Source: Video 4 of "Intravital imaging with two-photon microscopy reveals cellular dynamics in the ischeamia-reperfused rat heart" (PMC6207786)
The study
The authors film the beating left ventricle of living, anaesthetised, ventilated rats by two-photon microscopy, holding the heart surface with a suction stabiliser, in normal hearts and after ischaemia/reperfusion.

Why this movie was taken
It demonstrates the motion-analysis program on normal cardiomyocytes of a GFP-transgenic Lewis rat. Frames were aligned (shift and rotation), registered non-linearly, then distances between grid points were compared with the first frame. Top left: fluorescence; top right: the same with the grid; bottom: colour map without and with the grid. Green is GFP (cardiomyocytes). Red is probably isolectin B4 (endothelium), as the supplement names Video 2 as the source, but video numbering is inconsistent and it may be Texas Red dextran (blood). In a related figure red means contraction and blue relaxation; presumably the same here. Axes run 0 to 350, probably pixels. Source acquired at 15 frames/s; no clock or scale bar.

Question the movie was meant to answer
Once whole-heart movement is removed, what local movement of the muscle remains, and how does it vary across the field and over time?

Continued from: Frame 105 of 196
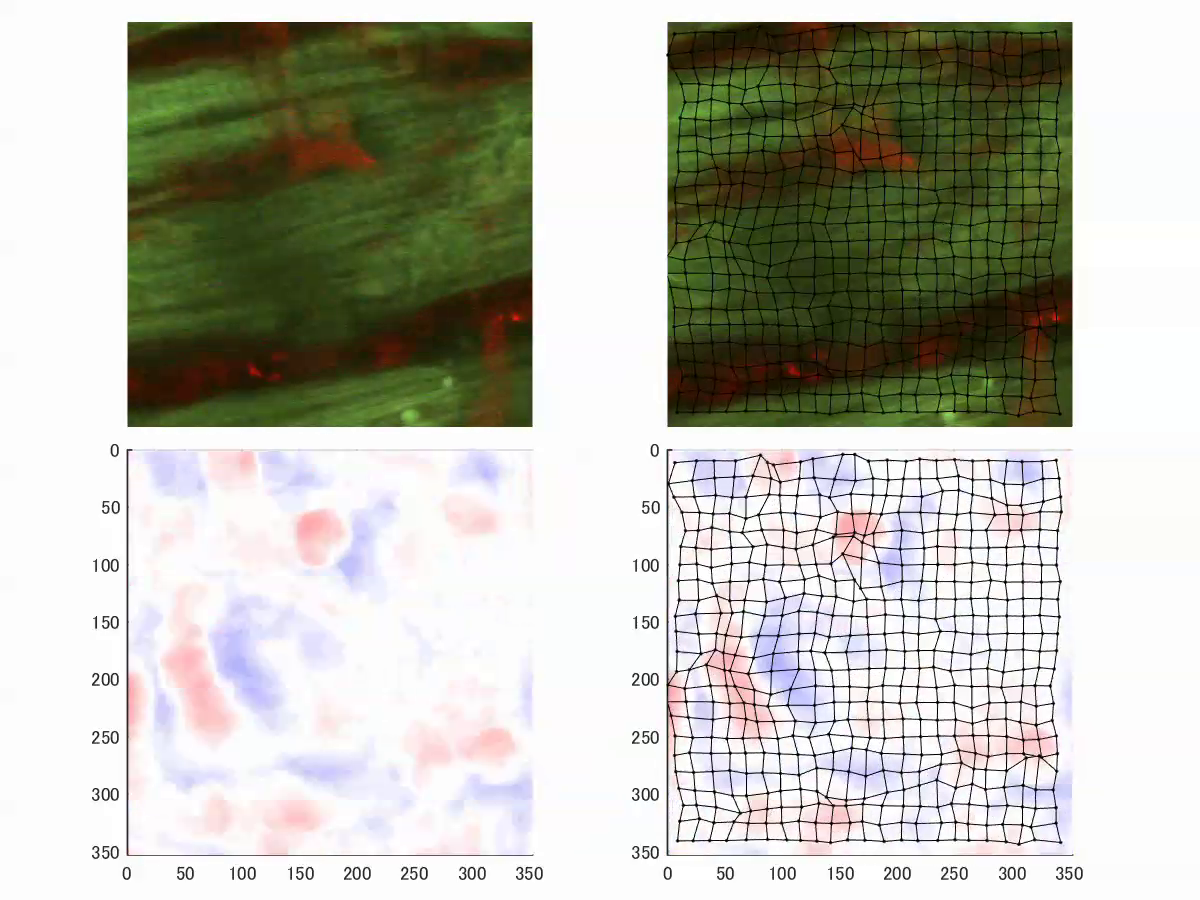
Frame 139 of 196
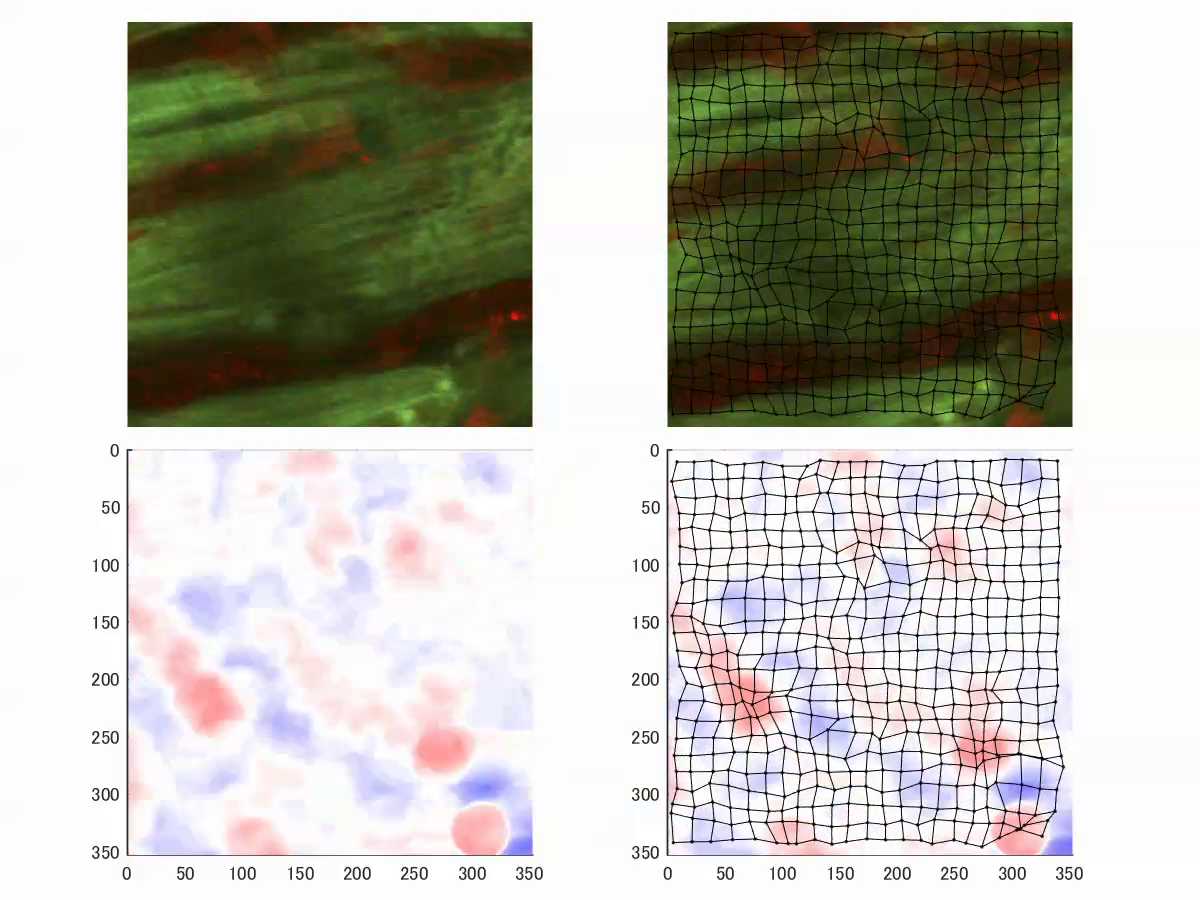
The upper myocardium still deforms and recovers, with fibre course and vessel layout preserved, but the region around the lower side branch no longer returns fully. Over the past second or so it has carried a contraction patch beside relaxation at the field corner through much of each cycle, several times stronger on average than earlier. The branch is also fainter on average. The tissue there has probably drifted slightly in depth or position, so the reference no longer fits it.

In this cycle, different regions respond at different phases. It begins with contraction and relaxation patches paired in the central muscle and the upper junction quiet. Presumed contraction then surges above that junction within two frames, stays strong for about four, and fades over the next three as a weak central patch returns. Around the peak the crossing branch stands out where the myocytes above the junction have faded. The muscle is probably tilting through the optical section, so each region departs from the reference at a different moment. The lower branch breaks up and rejoins during this time without following the upper focus.

The four strong frames differ in detail, so this plateau is real. The roughly eight-frame return, about 0.5 s at 15 frames/s, again favours ventilation over a normal rat heartbeat, though no airway or ECG trace confirms it.

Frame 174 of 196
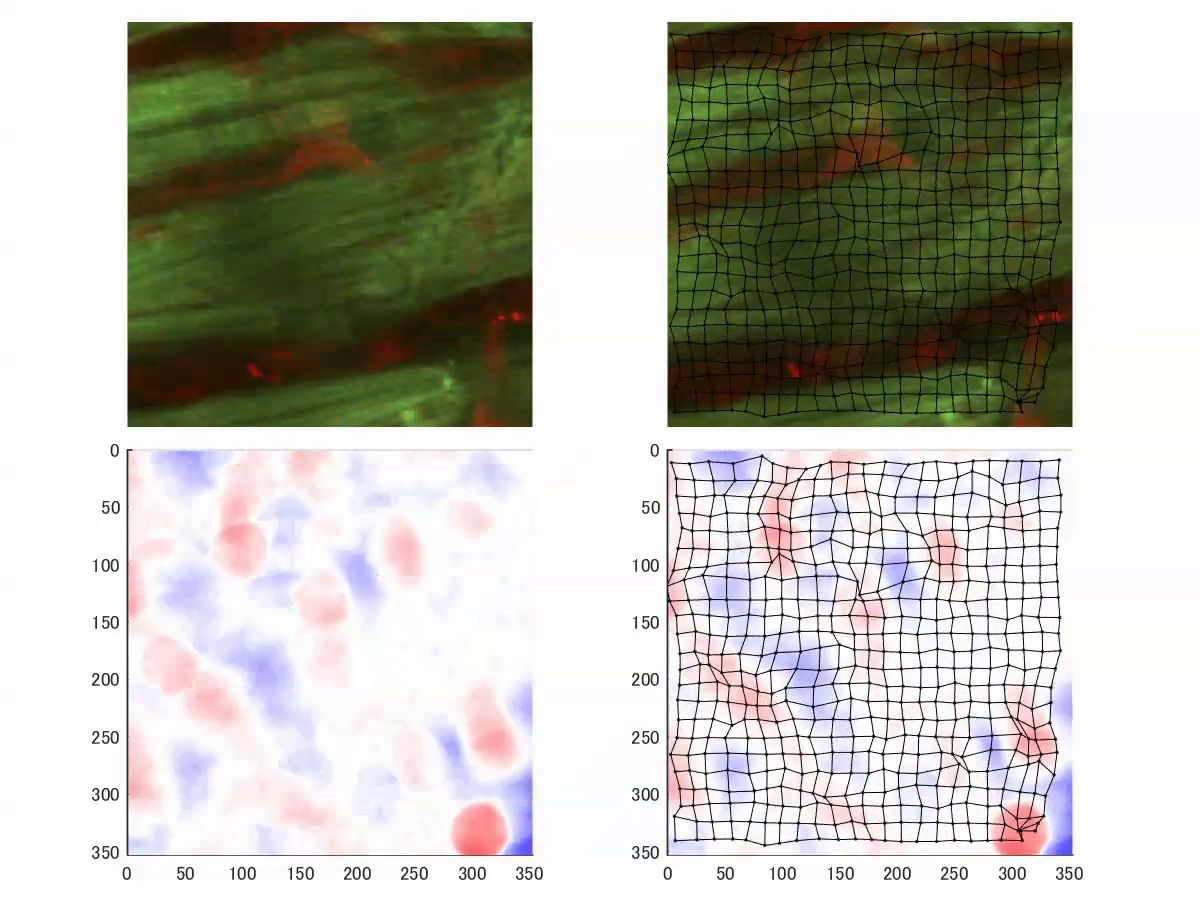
The myocardium keeps the same repeating deformation, with fibre course and vessel layout preserved and no sign of damage. The strain patch beside the lower side branch, however, persists across several cycles, and the branch remains patchy, so recovery there is incomplete.

In this cycle, presumed contraction and relaxation start paired obliquely across the central muscle, then nearly vanish for two frames. Contraction then surges above the upper junction, stays strong for about three frames and collapses in one, after which a weaker central pair returns. The sequence seen at frame 139 thus recurs after about the same interval. As before, the crossing branch appears beneath the focus while the myocytes above the junction dim by about a third, and they brighten when it collapses, favouring movement through the optical section over a local twitch.

The lower branch is continuous during part of this upper peak and broken in part, so it keeps no fixed relation to it. Passing blood cells and depth both could interrupt its dye.

A bright spot along the lower vessel shines again in the same place about eight frames later, suggesting a wall-bound structure rather than flowing blood.

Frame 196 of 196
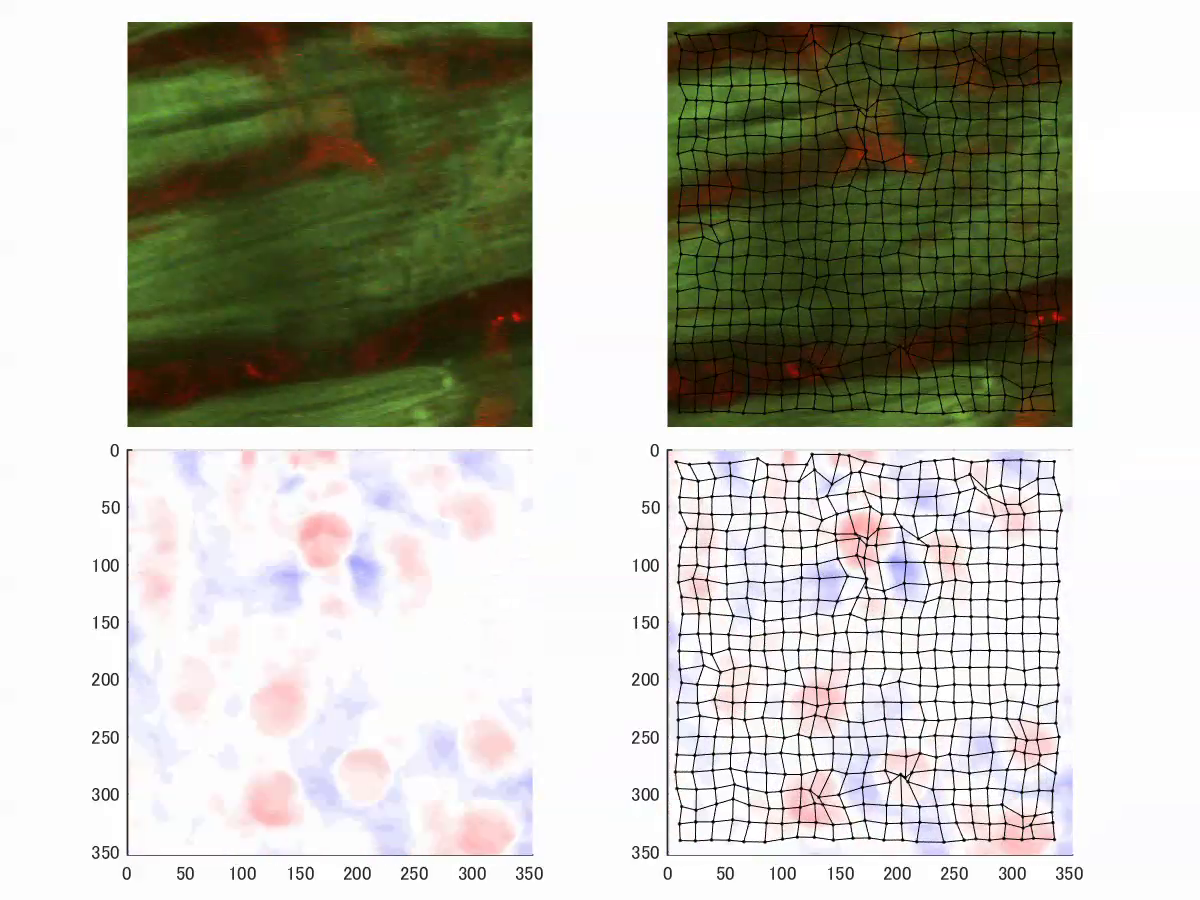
The myocardium ends the movie with its fibres, vessels and bright spots in the same layout, and the upper deformation is still reversible. This last cycle is weaker and less orderly, though. The muscle above the junction barely dims, and after two quiet frames presumed contraction bursts there at well under half its strongest level, weakens for one frame, rises again and then fades, leaving a small focus. A small contraction with a small loss of muscle signal again ties the patch to how far the tissue leaves the optical section.

At the first burst, relaxation and contraction lie side by side along the fibres in the dim central muscle. A patch shifted lengthwise would stretch tissue behind it and compress tissue ahead without net shortening, though poor tracking in dim tissue could do the same. This pair now coincides with the upper focus, so the regions do not keep a fixed phase order.

The lower branch is interrupted during the quiet frames, returns with the burst and breaks up again now. Its contraction patch weakens during the quiet frames and strengthens afterwards, favouring tissue crossing the optical section, while the corner beside it still has not returned to its earlier state. Residual motion is therefore patchy and recurrent, but coordinated sarcomere shortening remains undemonstrated.

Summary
Ventricular myocytes shorten when calcium activates their sarcomeres, and matrix and neighbouring cells pass the force along aligned fibres, with small vessels carried in the clefts. Here GFP-filled fibres kept their course, and vessels their layout, through 196 frames (about 13 s if 15 frames/s holds). The vessel label is most likely dextran in plasma, since the field matches the study's Texas Red-dextran recording.

Deformation was recurrent and mostly reversible. The myocytes above the middle vessel alternate between bright and dim roughly every eight frames (about 0.5 s), somewhat irregularly, while the muscle just below stays steady. The raw recording of this field moves as a whole at about the same rhythm. Fading in place fits tissue passing through the optical section, probably driven by ventilation: in stabilised, ventilated mouse hearts, breathing moved tissue mainly in depth and the heartbeat mainly in plane (PMC6079295). A rat heartbeat should take about three frames.

Presumed contraction kept returning near the upper vessel junction (peaks around frames 7, 40, 101, 134 and 171), each time as the myocytes there dimmed and a crossing branch came into view. From about frame 115 a second patch, beside the lower side branch, stopped recovering fully.

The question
The movie answers this partly. After alignment, what remains is patchy and unevenly distributed. It is strongest around the upper junction (frames 7, 101 and 163), recurs in the central muscle (frames 130 and 192) and beside the lower branch, and is weak across the field at frames 43 and 150. Regions change at different moments, but not in a consistent order.

What the patches mean stays open. The map does report local displacement that the program removed, and its red does mark image content drawn together. But the fluorescence shown has been realigned with it, so still fibres are no evidence against shortening. At the junction, one tissue layer replaces another as the signal grows, so depth change and mistracking explain it better than a local twitch. Real local strain is not excluded, but coordinated sarcomere contraction is not shown. Without an ECG, airway trace or colour scale, neither cardiac phase nor strain size can be assigned.

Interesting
First, muscle on the two sides of the middle vessel moves differently through the section: GFP signal varies by about 14% above and 3% below. Adjacent myocardial layers might slide or tilt along this cleft. I am fairly sure of the difference, but not of shear, since line scanning and realignment could contribute. ECG- and ventilation-gated volumes, with a brief ventilator pause, would test it.

Second, bright spots at the lower branch and along the lower vessel keep their places throughout. They could be dye aggregates on the wall or dye taken up by an endothelial or perivascular cell. An adherent leukocyte seems less likely, as it should carry GFP in this animal. I am confident that something is fixed there, but not what it is. Macrophage and pericyte markers would distinguish these.

Third, vessel label breaks into rounded gaps and becomes continuous again. The gap pattern is lost within a frame or two, whereas the muscle pattern returns about every eight frames, so these are most likely blood cells flowing through dyed plasma rather than vessels leaving the plane or closing. Flow is too fast to follow at this frame rate; fast line scans gated to the beat would tell whether it varies with it.

